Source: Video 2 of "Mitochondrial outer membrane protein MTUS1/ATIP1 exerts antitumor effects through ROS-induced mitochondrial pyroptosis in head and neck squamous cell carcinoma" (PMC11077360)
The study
The authors raise or lower the level of MTUS1/ATIP1, the product of a candidate tumour suppressor gene, in cultured human head and neck squamous cell carcinoma cells using lentiviruses, and test what this does to the cells and their mitochondria. The lines used in the paper are SCC9, SCC15, SCC25 and HSC3; which one is filmed here is not stated.

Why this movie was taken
It is one of a pair of live recordings of mitochondria. By its number and the supplementary legend, this one shows cells overexpressing MTUS1/ATIP1, and Video 1 shows control cells; no label in the frames confirms the condition. Mitochondria are stained with MitoTracker Red (red on black), and no other structure is marked. Single panel, time-lapse on a Zeiss LSM880 confocal microscope, 50 frames. The frame interval and total duration are not stated and no clock is printed. Scale bar 10 µm.

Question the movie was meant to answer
How are mitochondria shaped and distributed in a cell overexpressing MTUS1/ATIP1, and how, if at all, do they move over time?

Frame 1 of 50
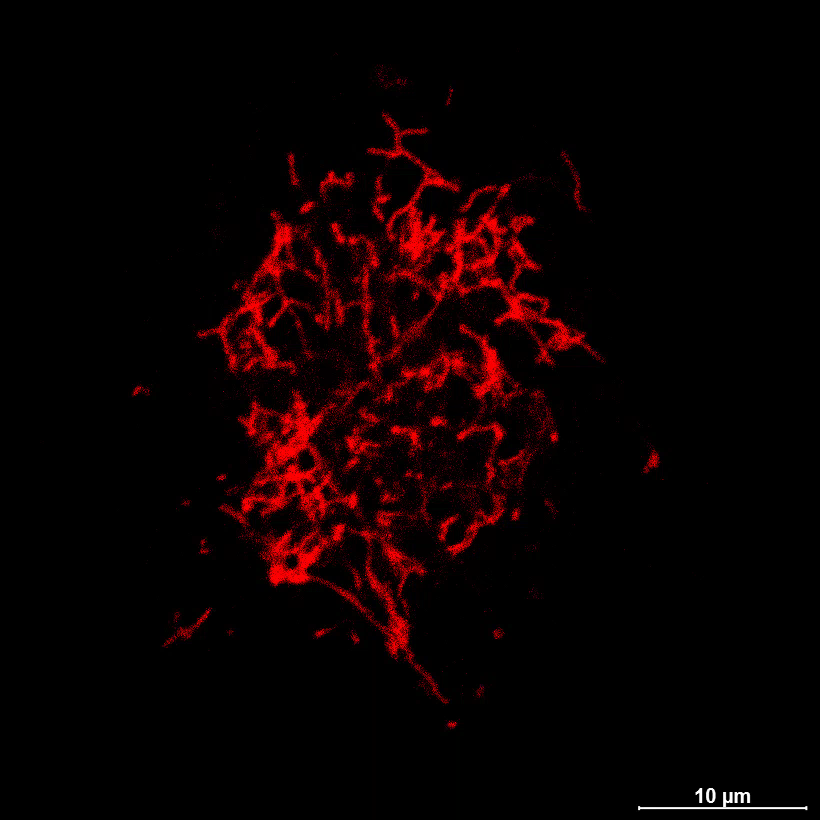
The mitochondria of what is probably a single carcinoma cell form a branched, partly interconnected network, the steady-state product of opposing processes. In mammalian cells generally, mitofusins and OPA1 fuse mitochondria, DRP1 divides them, and kinesin and dynein carry them along microtubules, so network shape reflects both remodelling and transport. ATIP1 has been linked to mitochondria, and other products of the MTUS1 gene bind microtubules, so extra ATIP1 could plausibly affect either one. The movie tests whether the network moves, divides or joins in a cell presumed to overexpress it.

At the start, fusion seems well represented: long tubules meet at three-way junctions and closed loops, especially in the upper half of the cell, while dense clusters gather along one flank. Thin tubules reach outward at both ends, probably along microtubules, and a few short mitochondria lie apart in the periphery. Short pieces and dim haze in the lower centre may be mitochondria passing out of the optical section, perhaps over or under the unstained nucleus, so they are not proof of fission. MitoTracker Red accumulates according to membrane potential, so the clear labelling suggests the mitochondria were polarised when loaded. One frame cannot reveal motion or an effect of ATIP1.

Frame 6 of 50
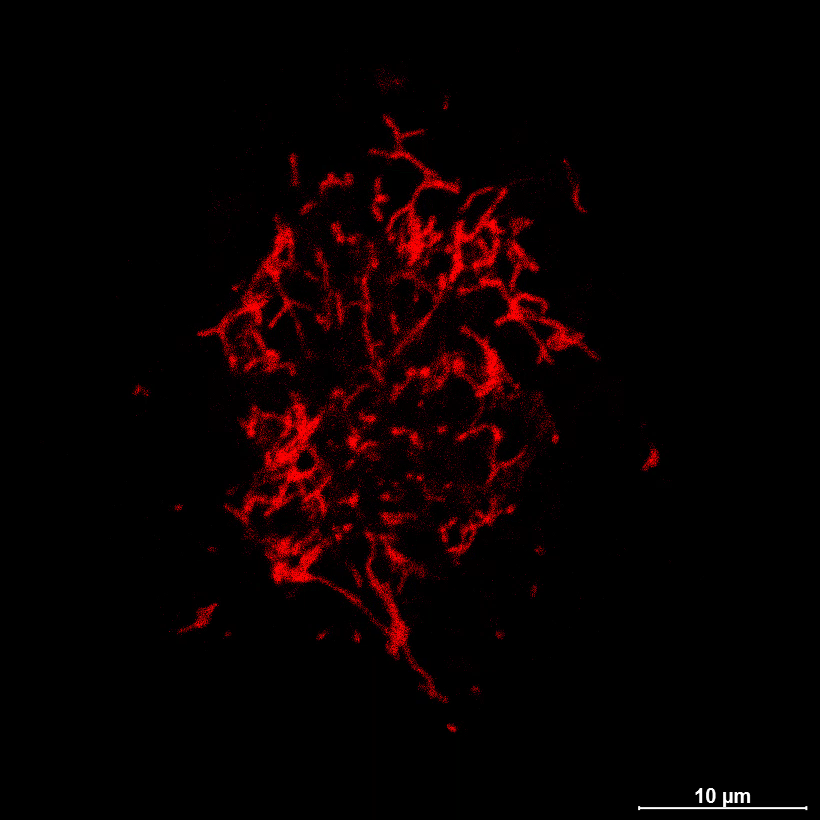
The network mostly holds its architecture while its free ends and small pieces shift, suggesting that the long tubules are anchored, by links to one another and probably to the cytoskeleton. The branched tubule at the upper tip, the loops along the upper flanks and the twin strands converging at the lower end all keep their junctions and positions.

The clearest change is in an isolated mitochondrion beyond the lower flank: it stays a slender rod about 4 µm long through frame 5, then shortens to under 3 µm and thickens by frame 6, its outer end drawing toward the cell. So abrupt a change fits the release of a stretched tubule or motor-driven retraction, though tilting out of the section could look similar. At the lower margin of the central region, an open hook stays open: its near arm breaks into beads that stand apart from the base, while a narrow slit appears in its far arm, as if two strands ran side by side there. Beading and gaps alone do not show fission.

Slightly weaker labelling and less haze probably reflect bleaching or a small focus shift rather than depolarisation. Without a frame interval or the control, this stability cannot be credited to ATIP1.

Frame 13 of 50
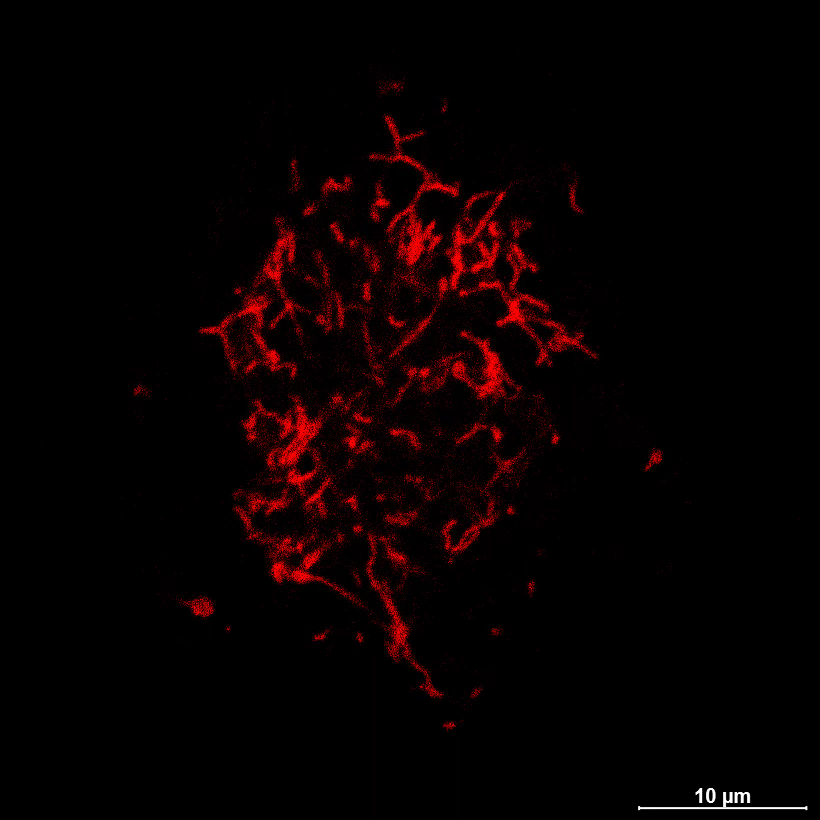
The network's scaffold still holds while single mitochondria change shape, so remodelling here is local. The isolated mitochondrion beyond the lower flank goes furthest: it rounds into a globule about 1.5–2 µm across by frames 8–11, then puts out a faint outward tail. Its imaged area stays near 1.8–2.0 µm² and its total label does not fall, so the same material seems to have been gathered up, as when tension along a microtubule is lost; swelling is not needed. It also shifts about 0.7 µm along the flank.

In the upper centre, the faint long tubule loses its link to the bead-like segment above it by about frame 13, but a thin side branch still ties it to a hairpin-shaped mitochondrion nearby. Separation, fission or dimming could explain the gap. A short rod beside it bends into a shallow C between frames 8 and 11, so bending forces act on it. The hook at the lower central margin regains its near arm, rejoined to the base by frame 8, and stays open at the top; its earlier break was therefore temporary contact loss or focus. The hooked tubule higher up thins and shows a gap above its lower branch.

The upper branches begin to shift toward the cell centre, by about 0.2 µm. Long-range transport is not evident.

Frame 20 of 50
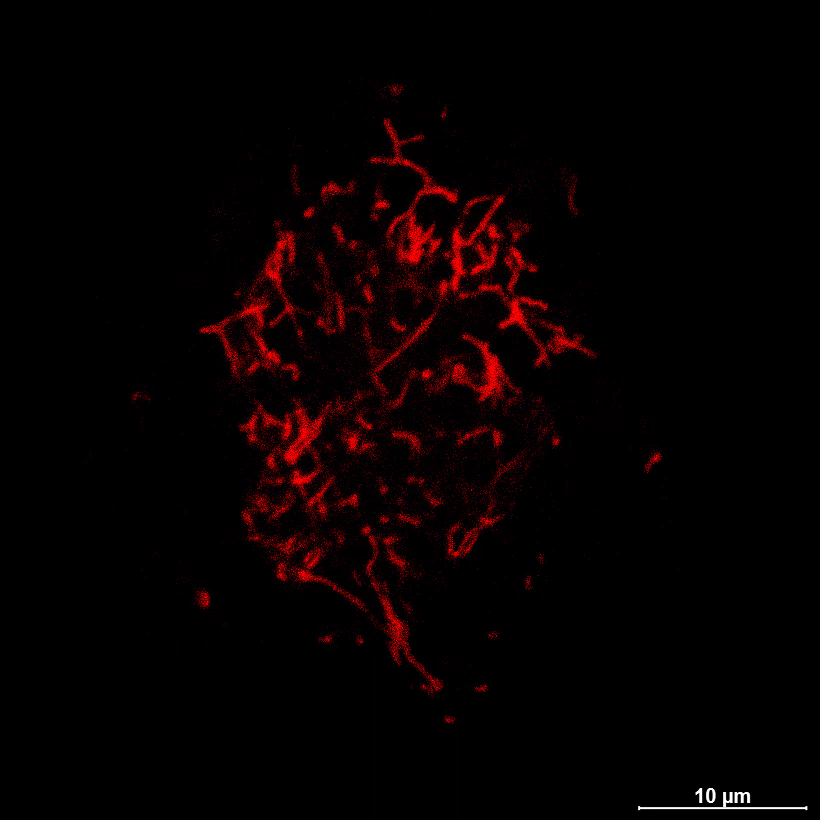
A long tubule in the upper centre extends by roughly 0.7 µm between frames 14 and 17 and meets the lower part of the faint tubule beside it. The resulting V-shaped corner persists, making this the best candidate so far for a new connection. Motors or microtubule growth probably drew the tip along; contact may precede mitofusin-driven fusion, but this single label shows no mixing of contents, and the end may partly have come into the section.

The hook at the lower central margin narrows as its near arm leans inward, without closing, and the slit in its far arm remains. The isolated globule beyond the lower flank elongates, becomes briefly two-lobed, then ends as a smaller, dimmer body, still creeping along the flank. Its label now falls as its area does, unlike during rounding, which fits turning or leaving focus; no separate daughter confirms fission. The branched tubule in the lower central region fades to a thin trace, probably through focus or bleaching.

The outer branches are not fixed. The upper tip has moved inward by nearly 0.5 µm since the start, with the branches below it following, and the lower tip has drawn back toward the cell, so the network appears to be slowly contracting.

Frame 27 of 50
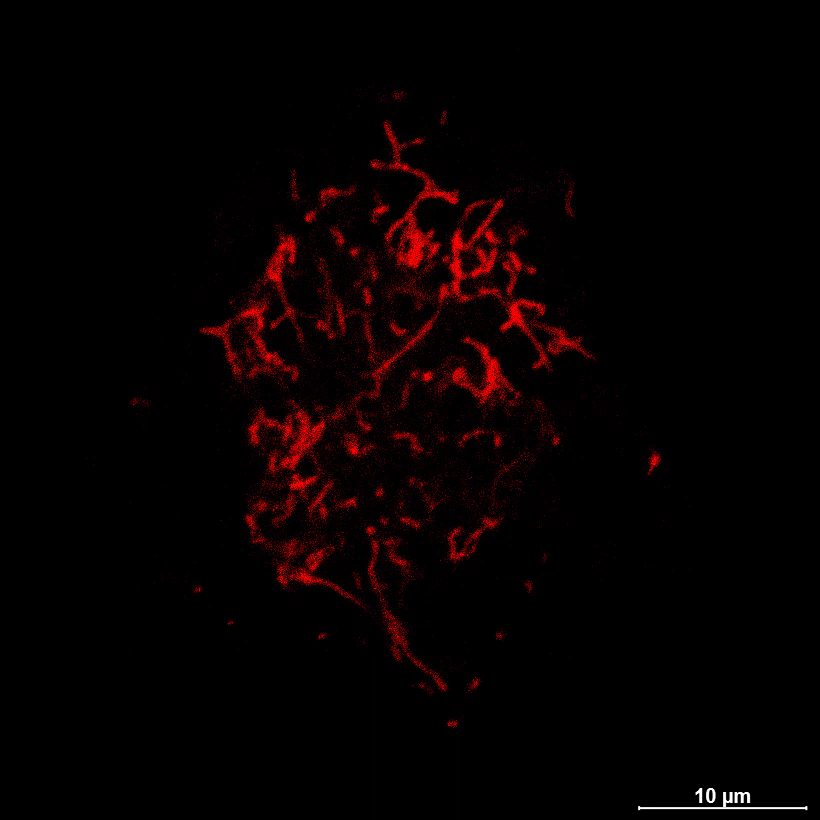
The long tubule in the upper centre keeps the corner it made with the faint tubule beside it, so that contact has lasted, although fusion remains unproven. The short stub below the corner swings: first it points toward the curved tubule on the nuclear side, then from about frame 25 it lines up with a faint strand leading to the dense cluster on the opposite flank, and the two look continuous at frames 26–27. A tip that tries one neighbour and then another fits motor-driven probing along crossing microtubules, though some of the strand may only have come into focus. Nearby, the hairpin-shaped mitochondrion closes across its open end by about frame 25 to make a small narrow loop, probably by folding onto itself.

At the lower end, the strand from the flank, already thinning where it met the thicker strand, stops short of it from about frame 23. Separation, fission or dimming could each leave this gap. The isolated mitochondrion beyond the lower flank shrinks to a speck after about frame 23, most simply by leaving the section.

The inward creep of the network continues. The upper tip has now moved about 0.7 µm and the upper centre nearly 0.5 µm since the start, while the lower junction stays nearly still. No long-range transport is seen.

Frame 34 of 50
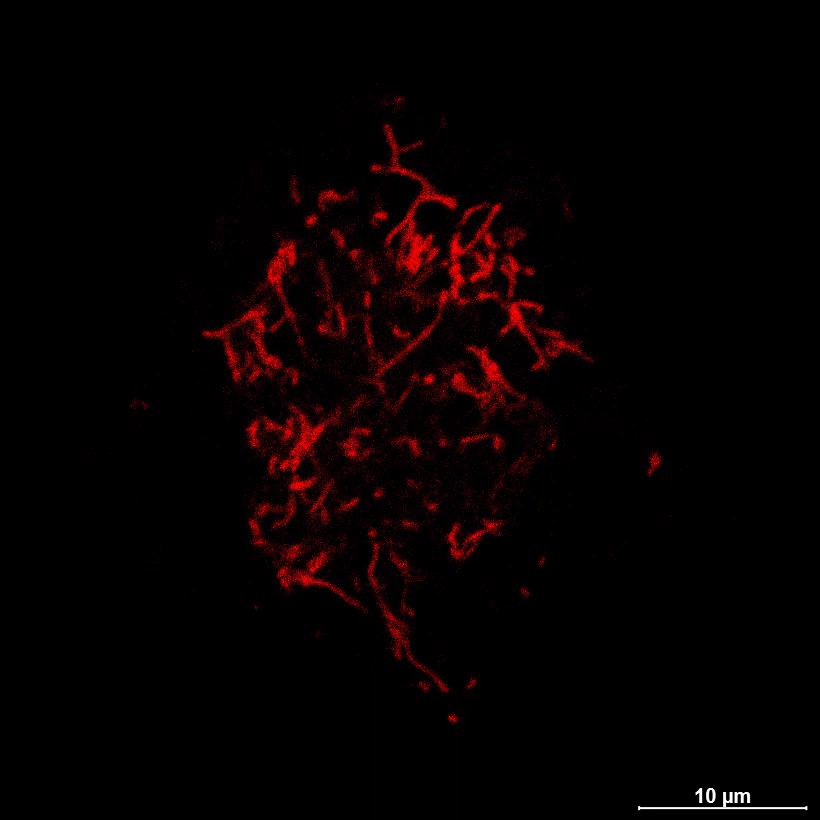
The lasting contact in the upper centre and the brief one below it now behave differently. The long tubule keeps its corner with the faint neighbour, whose lower part now shows as a clearer strand running into it. The stub beneath loses its alignment with the strand from the dense cluster: by about frame 31 it angles back toward the nuclear side, and a gap remains at frame 34. This supports the idea of reversible probing, probably driven by motors or shifting microtubules, and argues against stable fusion with the cluster. Fission or a focus change could also have left the gap.

The curved tubule on the nuclear side straightens into a short diagonal rod, and the upper arm of the thick crescent nearby shortens and loses its bend, consistent with changing tension, though tilting is possible. The hook at the lower central margin stays open.

Several peripheral specks vanish, most simply out of focus. The upper branches and upper centre move together toward the lower end by another 0.2 µm or so, bringing the upper tip about 0.9 µm from its starting place, so the branches are linked rather than fixed. No long-range transport appears.

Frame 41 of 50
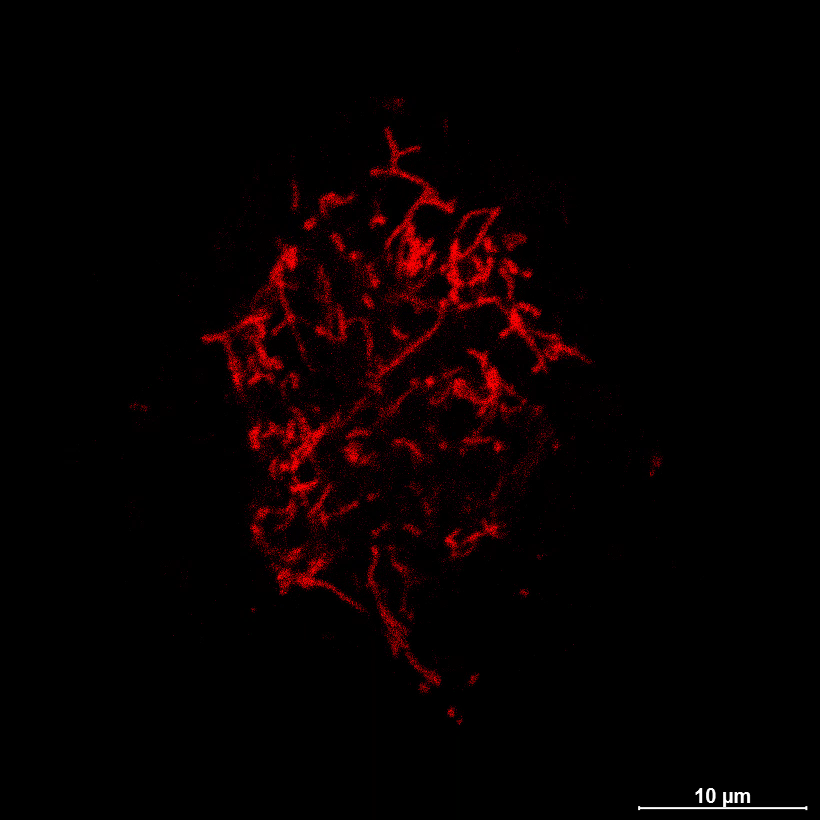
The mitochondria around the lasting corner rearrange their contacts again. The strand from the dense cluster, which had lost the stub below the corner, bends over and joins the lower end of the diagonal rod on the nuclear side at frames 36–39. By frame 41 that link has weakened and the strand again nearly reaches the stub, so neither contact was settled. Motor pulling or bending microtubules probably shift these tips. The faint tubule at the corner keeps its curved link to the small loop, now brighter and more rounded; because that link was there before, it is not a new connection.

The diagonal rod lengthens into a strand running through a bead toward the thick crescent. The network brightens and shows more haze while an outlying mitochondrion dims sharply from about frame 38, so a focus change could reveal some links and hide others. The lower central branch also reappears as a hazy band, arguing that focus, more than bleaching, hid it earlier.

At the lower tip the strand shortens by roughly 0.7 µm, through retraction or tilt. The upper tip has crept in by about 1.1 µm and the upper centre by about 0.9 µm since the start, so the scaffold keeps its connections while contracting.

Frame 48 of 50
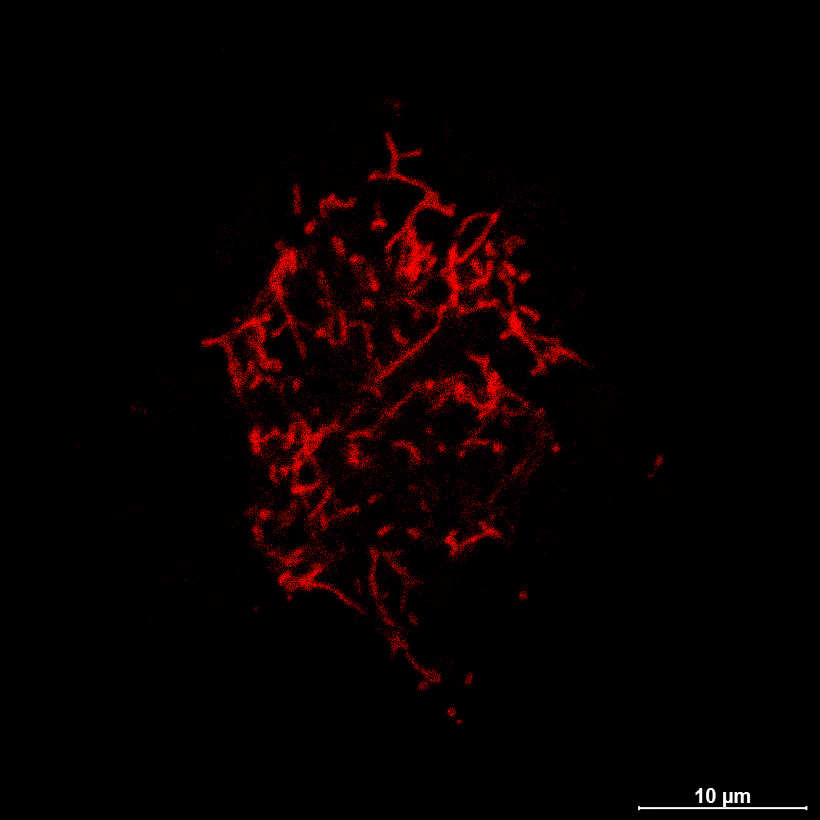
The network keeps adjusting its contacts while the main scaffold holds. The diagonal strand on the nuclear side is now almost continuous: its lower end reaches the short arched tubule below it by frames 46 to 48, and its upper end runs through the bead into the thick crescent. Progressive tip extension or tethering before fusion could produce this, but tubules settling into the section would look the same.

In the upper centre, the small loop keeps its shape and the arch beside it still runs to the lasting corner, dimming briefly but not parting. From about frame 43 a faint bridge joins the bead beside the loop to a strand from the flank. At the lower end the opposite happens: the thick strand thins just above its junction and is nearly parted from the body below by frame 48. Pulling apart, fission or loss of focus could each do this.

The upper branches and upper centre shift together by roughly 0.2 µm toward the lower end, continuing the earlier creep, while the lower tip barely moves, which fits linked tubules under shared tension. The outlying mitochondrion stays faint. Long-range transport remains absent.

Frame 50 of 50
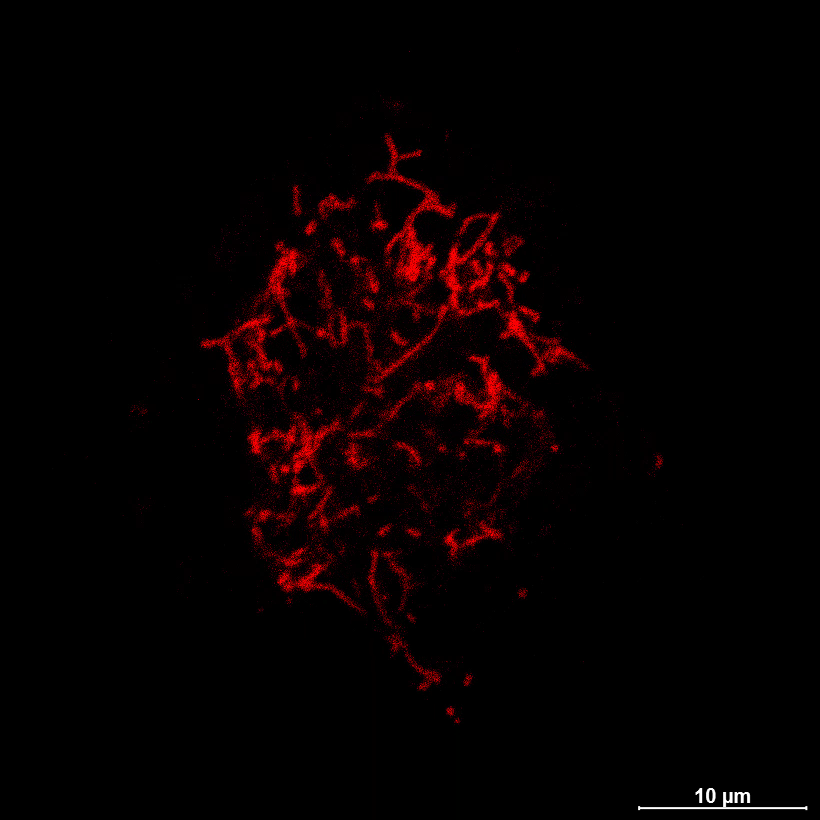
The network ends the movie still holding local contacts on a connected scaffold. The diagonal strand on the nuclear side stays joined, faintly, to the short tubule at its lower end through frames 48 to 50, while its link from the bead to the thick crescent looks weaker. In the upper centre, the arch still runs to the lasting corner, and the faint bridge still links the bead beside the narrow loop to a strand from the flank. The thick strand at the lower end remains nearly parted above its junction. Motor pulling and tethering could hold these tips together or draw them apart, but slight focus changes could reveal or hide the same links, and none is proven fusion or fission.

The outlying mitochondrion is a dim spot, too faint for its shape to say much about its state.

Overall, the mitochondria stay mostly tubular, with no collapse, wholesale fragmentation or long-range transport, while the network has drawn in from both ends. The visible label does not prove that they are still polarised, because the common form of MitoTracker Red stays bound after potential is lost (PMC11083894). Crediting any of this behaviour to ATIP1 would require control cells imaged at a known frame interval.

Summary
Mitochondrial fusion, fission and cytoskeletal pulling together shape networks like this one. No clock is printed, so times are frame numbers. Throughout frames 1–50 the carcinoma cell keeps a branched, mostly tubular network whose main junctions survive while tips and short pieces remodel and the whole network slowly contracts.

A free-lying mitochondrion stays a rod about 4 µm long to frame 5, rounds into a globule by frames 8–11, and dwindles to a speck by 27 after shifting roughly 2.4 µm along the flank. A long tubule extends by about 0.7 µm to meet a neighbour by frame 17, and that corner lasts to the end. A strand from the dense cluster joins the stub below it near frames 26–27, parts, joins a rod on the nuclear side at 36–39, then parts again. By frames 46–50 that rod is nearly continuous with a short tubule below it. Motors, bending microtubules and tethering could drive these contacts; fusion is unproven. Labelling falls to about 55% by frame 31, then partly recovers, so focus contributes as well as bleaching.

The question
The movie answers the question partly. Mitochondria in this cell are branched tubules and loops with some short pieces, spread through most of the visible cell and dense along one flank (frame 1). They move in two ways: individual tips extend, bend or swing by about a micrometre (frames 14–27), and the upper two-thirds of the network creeps about 1 µm toward the lower end (compare 1 and 50). I see no clear long-range transport, wholesale fragmentation or collapse.

The companion control recording (Video 1) also shows a lasting tubular network, but with more long, roughly parallel tubules bundled along the cell, and its centre moves by only about 0.2 µm. A free control tubule retracts about 2.5 µm and some peripheral mitochondria shorten or round up, so these behaviours are not unique to the presumed overexpressing cell. Neither frame interval is stated, one cell of each is shown, and a single section cannot separate every join or break from focus. An effect of ATIP1 is therefore not established.

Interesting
First, the network shortens from both ends: its upper tip moves inward by about 1.4 µm, its upper centre by about 1.1 µm in the same direction, and its lower tip by about 1.3 µm the opposite way, while the lower junction moves only about 0.2 µm. Both flanks also draw in slightly. Uniform stage drift cannot explain this, and an outlying mitochondrion beside the cell hardly moves. Cell retraction, shared cytoskeletal tension or light stress could; a common MitoTracker Red dye can act as a photosensitiser (PMC6009383). I am confident of the movement, not its cause; membrane and microtubule labels, with lower illumination, would test it.

Second, the flank strand that converges near the lower end in frame 1 thins, shows a gap from about frame 23 and never rejoins, and the thick strand it had met nearly parts by frame 48. This could be fission or detachment as the network is pulled, or dimming. My confidence is low to moderate; z-stacks with labelled DRP1, plus matrix photoactivation to test continuity, would decide.

Third, the free-lying mitochondrion rounds without gaining imaged area or losing label through frame 13, which favours curling or recoil over swelling; its later loss of area and label fits leaving the section. Volumetric imaging with a potential-sensitive dye and a potential-independent matrix marker would test both readings.

